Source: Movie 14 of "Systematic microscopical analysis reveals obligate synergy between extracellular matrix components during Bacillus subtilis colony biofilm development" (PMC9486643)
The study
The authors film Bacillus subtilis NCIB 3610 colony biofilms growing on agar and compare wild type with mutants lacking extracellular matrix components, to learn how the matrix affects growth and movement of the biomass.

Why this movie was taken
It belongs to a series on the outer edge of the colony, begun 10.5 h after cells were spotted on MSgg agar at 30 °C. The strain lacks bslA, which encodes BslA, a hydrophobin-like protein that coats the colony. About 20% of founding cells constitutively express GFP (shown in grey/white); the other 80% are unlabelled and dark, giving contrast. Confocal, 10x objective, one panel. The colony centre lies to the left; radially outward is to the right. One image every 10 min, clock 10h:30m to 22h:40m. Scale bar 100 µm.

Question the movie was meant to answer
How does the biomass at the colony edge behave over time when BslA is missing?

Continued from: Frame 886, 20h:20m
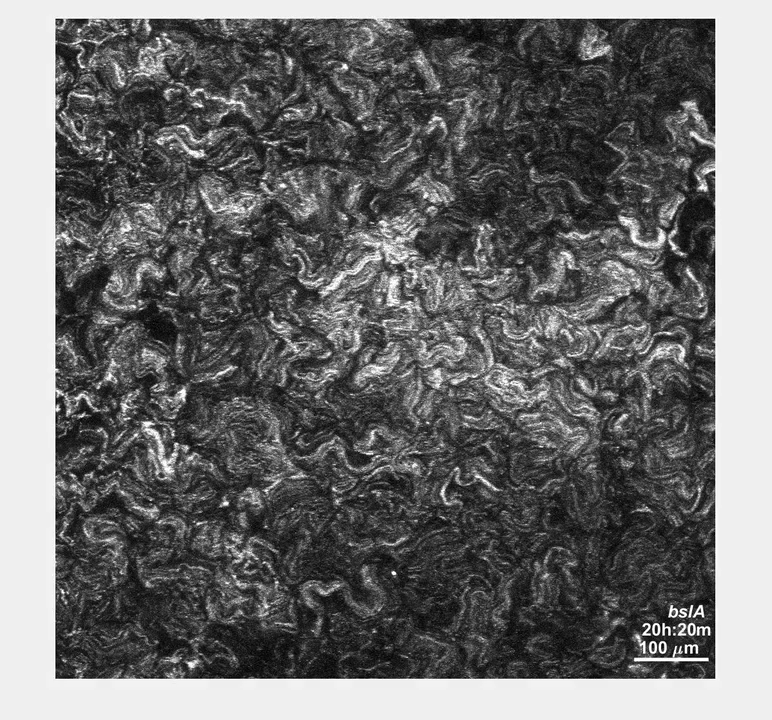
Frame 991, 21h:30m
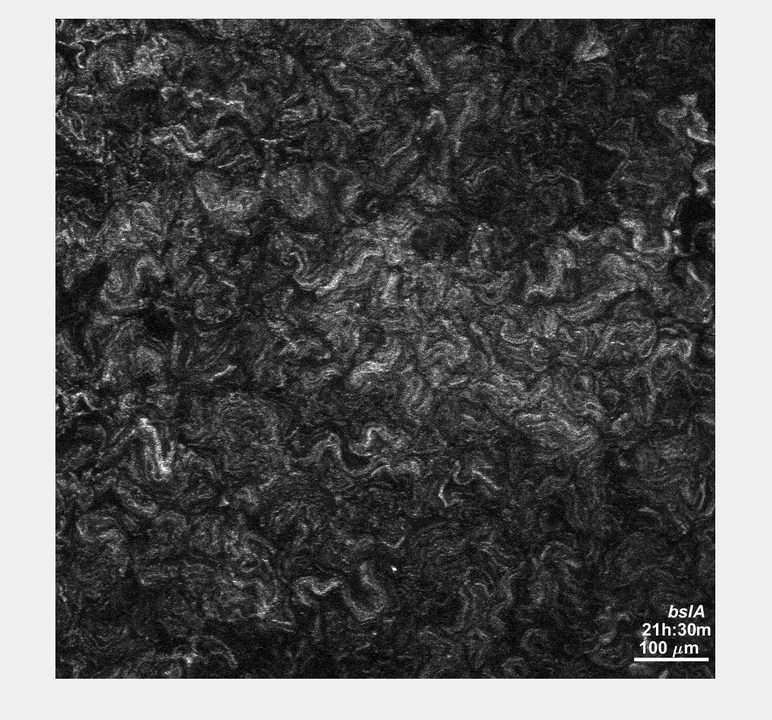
The biomass behind the departed rim is now close to jammed. Over 70 minutes the curled labelled patch near the front moves outward by about 7-11 µm, and the rounded lobe farther back by about 10 µm, or 0.1-0.15 µm per minute, roughly half the previous rate. Bar-like bundles and folds deeper in keep their positions almost exactly. Such a slowdown strengthens the view that chains here have nearly stopped elongating, probably from nutrient shortage, though crowded biomass could also be holding back slow growth.

Small adjustments continue in the outer half. The curled patch deepens its U by several micrometres more, and a narrow dark cleft between labelled bundles opens slightly. Bundles may be peeling apart there, or unlabelled kin may be entering the imaged plane.

The folds neither relax nor disperse without BslA, so their shapes outlast rapid growth. GFP signal rises and falls repeatedly before ending dim, so detection or focus explains it better than lost expression or death.

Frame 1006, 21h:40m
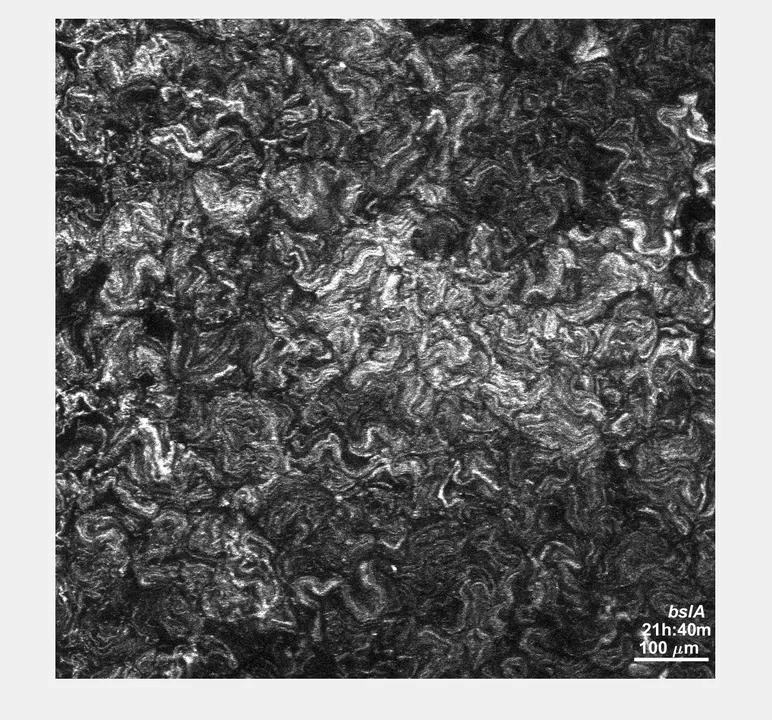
The biomass behind the departed rim stays jammed over these ten minutes. The curled labelled patch near the front, the S-shaped folds and the bar-like bundles keep their shapes and positions to within a few micrometres. That agrees with the slow creep of the previous 70 minutes, 0.1-0.15 µm per minute, but the interval is too short to show whether elongation has stopped.

GFP signal recovers by the same factor across the whole field without any change in the folds, so the dim cells at 21h:30m had not lost their GFP or died; detection or display is the likelier cause.

The clearer signal also shows thin, curved labelled strands within several dim regions, including the rounded mid-field pocket. Those regions are therefore probably not purely unlabelled kin: a few labelled chains may run among them, or lie partly above or below the imaged plane. The clean lineage borders described earlier hold best for large bundles, and mixing at the scale of single chains remains unresolved.

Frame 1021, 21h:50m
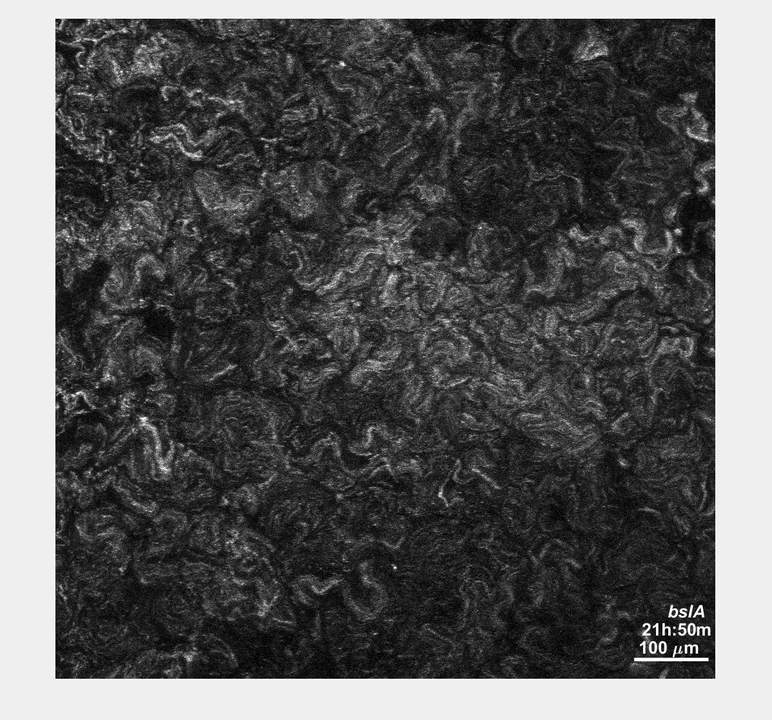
The biomass behind the departed rim stays jammed, with no fold visibly forming, relaxing or slipping in these ten minutes. The curled labelled patch near the front, the rounded mid-field pocket and the hairpins around it keep their shapes and positions to within about a micrometre. This fits chains that have nearly stopped elongating, held by crowding and probably by the remaining matrix without BslA. The interval is too short to exclude very slow growth.

GFP signal drops by more than a third, and by nearly the same factor from the inner to the outer part of the field. Stable GFP would not be lost this fast, and an uneven or sloping biofilm slipping out of focus would not dim so evenly, so a change in detection or display is likelier. Thin strands in the rounded pocket are now barely detectable, so fine-scale lineage mixing there remains unresolved.

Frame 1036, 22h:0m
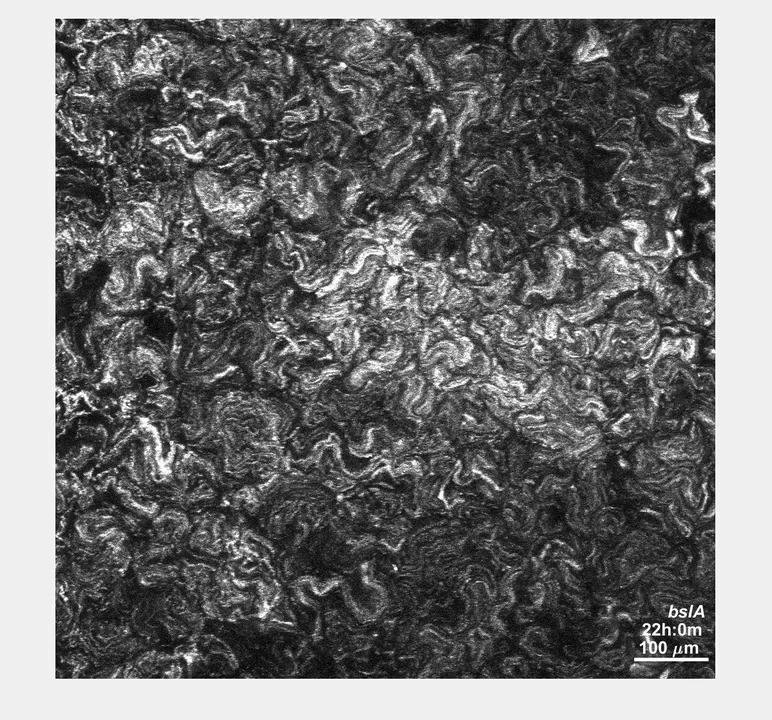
The biomass behind the departed rim remains jammed: the curled labelled patch near the front, the S-shaped bundles and the mid-field hairpins keep their shapes and positions to within about 2-3 µm. Chains here have probably nearly stopped elongating, with crowding and the remaining matrix holding their folds in place without BslA, though ten minutes could hide very slow growth.

GFP signal returns by much the same factor across the whole field, while the folds beneath stay the same. The cells had therefore not died or lost their GFP, and a detection or display change remains the best explanation. Parallel strands again run continuously around tight bends, so the chains still pack as aligned bundles.

The rounded mid-field pocket and the narrow clefts stay dark despite this recovery, so they probably hold mostly unlabelled kin, or gaps in the clefts. Faint curved strands reappear in the pocket, but one optical section cannot show whether they run among unlabelled chains or above or below them.

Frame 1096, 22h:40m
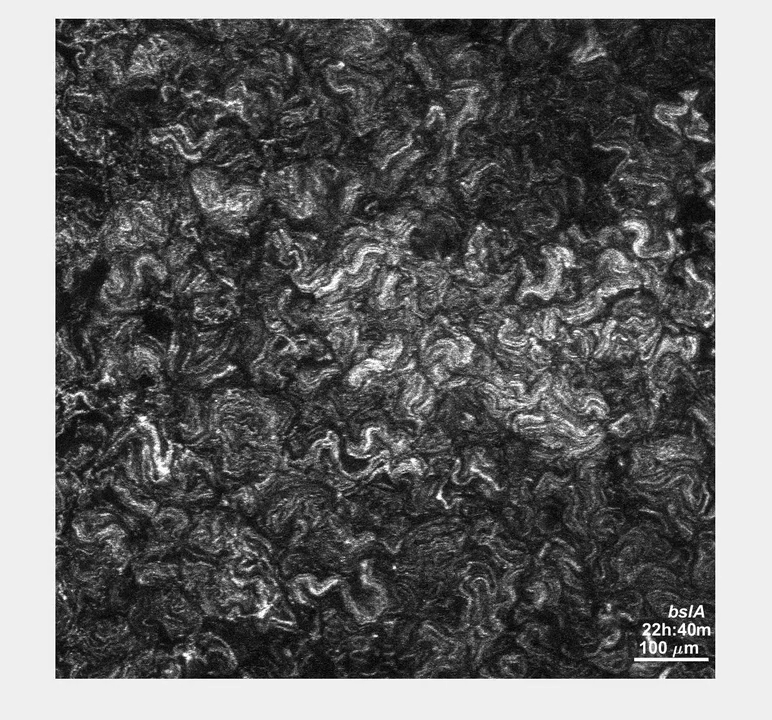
The biomass behind the departed rim ends the movie close to jammed. Over 40 minutes, the curled labelled patch near the front, the mid-field hairpins and the narrow clefts hold their positions to within a few micrometres; relative to the still interior, the outermost folds edge outward by only about 2-4 µm, 0.1 µm per minute or less. Chains have probably almost stopped elongating here, though crowding could also restrain slow growth.

GFP signal swings twice across the field while the folds persist, so it is not reporting expression or death. Fine detail swings too: some bundles look broader and more continuous, then return to finer strands, and then broaden again. The focus therefore probably samples slightly different depths of bundles that also fold vertically, which may explain why strands in the dim pockets come and go.

Without BslA, the edge still spread rapidly and left behind cohesive, buckled lineages whose folds outlast growth. Chaining, crowding and the remaining matrix probably suffice for this, but wild type is needed to show whether BslA changes the rate or pattern.

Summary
*Bacillus subtilis* lacking BslA spreads as a sheet of aligned cell bundles, probably chains of unseparated daughters, whose growth pushes the edge outward and buckles the bundles. From 10h:30m to 13h:50m the front advanced about 2.9, then 3.5 µm per minute. Folds 200-250 µm behind it moved at roughly a third of that speed, and speed rose smoothly toward the rim, so growth across a band several hundred micrometres deep, perhaps with matrix swelling, adds up at the front.

The rim left the field at about 14h:20m-14h:30m, and the biomass left behind slowed. From 16h:10m to 18h:50m outer folds crept outward, by the end at about 0.4 µm per minute, while deeper ones barely moved. Bundles deepened their folds and pinched unlabelled sectors. The biomass as a whole still stretched radially; compression was local, for example beside one unlabelled sector. Creep fell to about 0.3 µm per minute between 18h:50m and 20h:10m, to 0.1-0.15 by 21h:30m, and to 0.1 or less at the end, probably because nutrients ran short and crowding restrained the chains. Most GFP swings change the whole field by nearly the same factor, so they reflect detection or display, not biology.

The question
The movie answers this partly. Without BslA, the edge expands quickly and steadily, leaving cohesive, folded lineages that slow and then nearly jam. Frames from 10h:30m to 13h:50m show the advancing edge. Those from 15h:30m to 18h:50m show slowing and folding behind it, and 21h:30m to 22h:40m show near-arrest. BslA is therefore not required for early spreading or for cohesive folding.

The movie cannot show whether BslA changes the rate or pattern, because wild type was not compared. In single companion edge movies over the same 200 minutes, a *tapA* strain advances at a similar 3.2-3.5 µm per minute but an *epsH* strain at only about 1, so this *bslA* edge is much faster than one lacking exopolysaccharide. The movie also cannot show how the rim behaves after about 14h:30m, when it is out of view. The jamming describes biomass behind the edge, so it does not mean the colony stopped spreading.

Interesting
1. Folding may break up radial sectors. Long labelled bundles and dark sectors at 16h:10m become short curls and isolated pockets by 22h:40m. Folding could scramble lineage geometry without dispersing kin. I am fairly sure of the change in this plane, but not in three dimensions. Two-colour z-stacks, tracing each sector, would test it.

2. Folds outlast expansion. They neither open nor disperse after about 20h:10m, so they may be stored compression or shapes set by matrix and crowding. The companion *epsH* and *tapA* movies also keep their folds behind the edge, so neither exopolysaccharide nor TapA seems necessary on its own. I am sure of the persistence, not the cause. Cutting the biomass with a laser and watching for recoil, in *bslA* strains with and without the other matrix components, would separate these.

3. The drive for expansion seems to travel with the rim: at 13h:50m outward speed rises from about 0.3 µm per minute some 700 µm behind the front to nearly 4 at it, and each place slows within hours once the rim has passed. This suggests a nutrient-limited growth band. I am moderately sure, because motion is only a proxy for growth. A growth reporter, velocity mapping with a moving field and altered nutrient supply would test it.

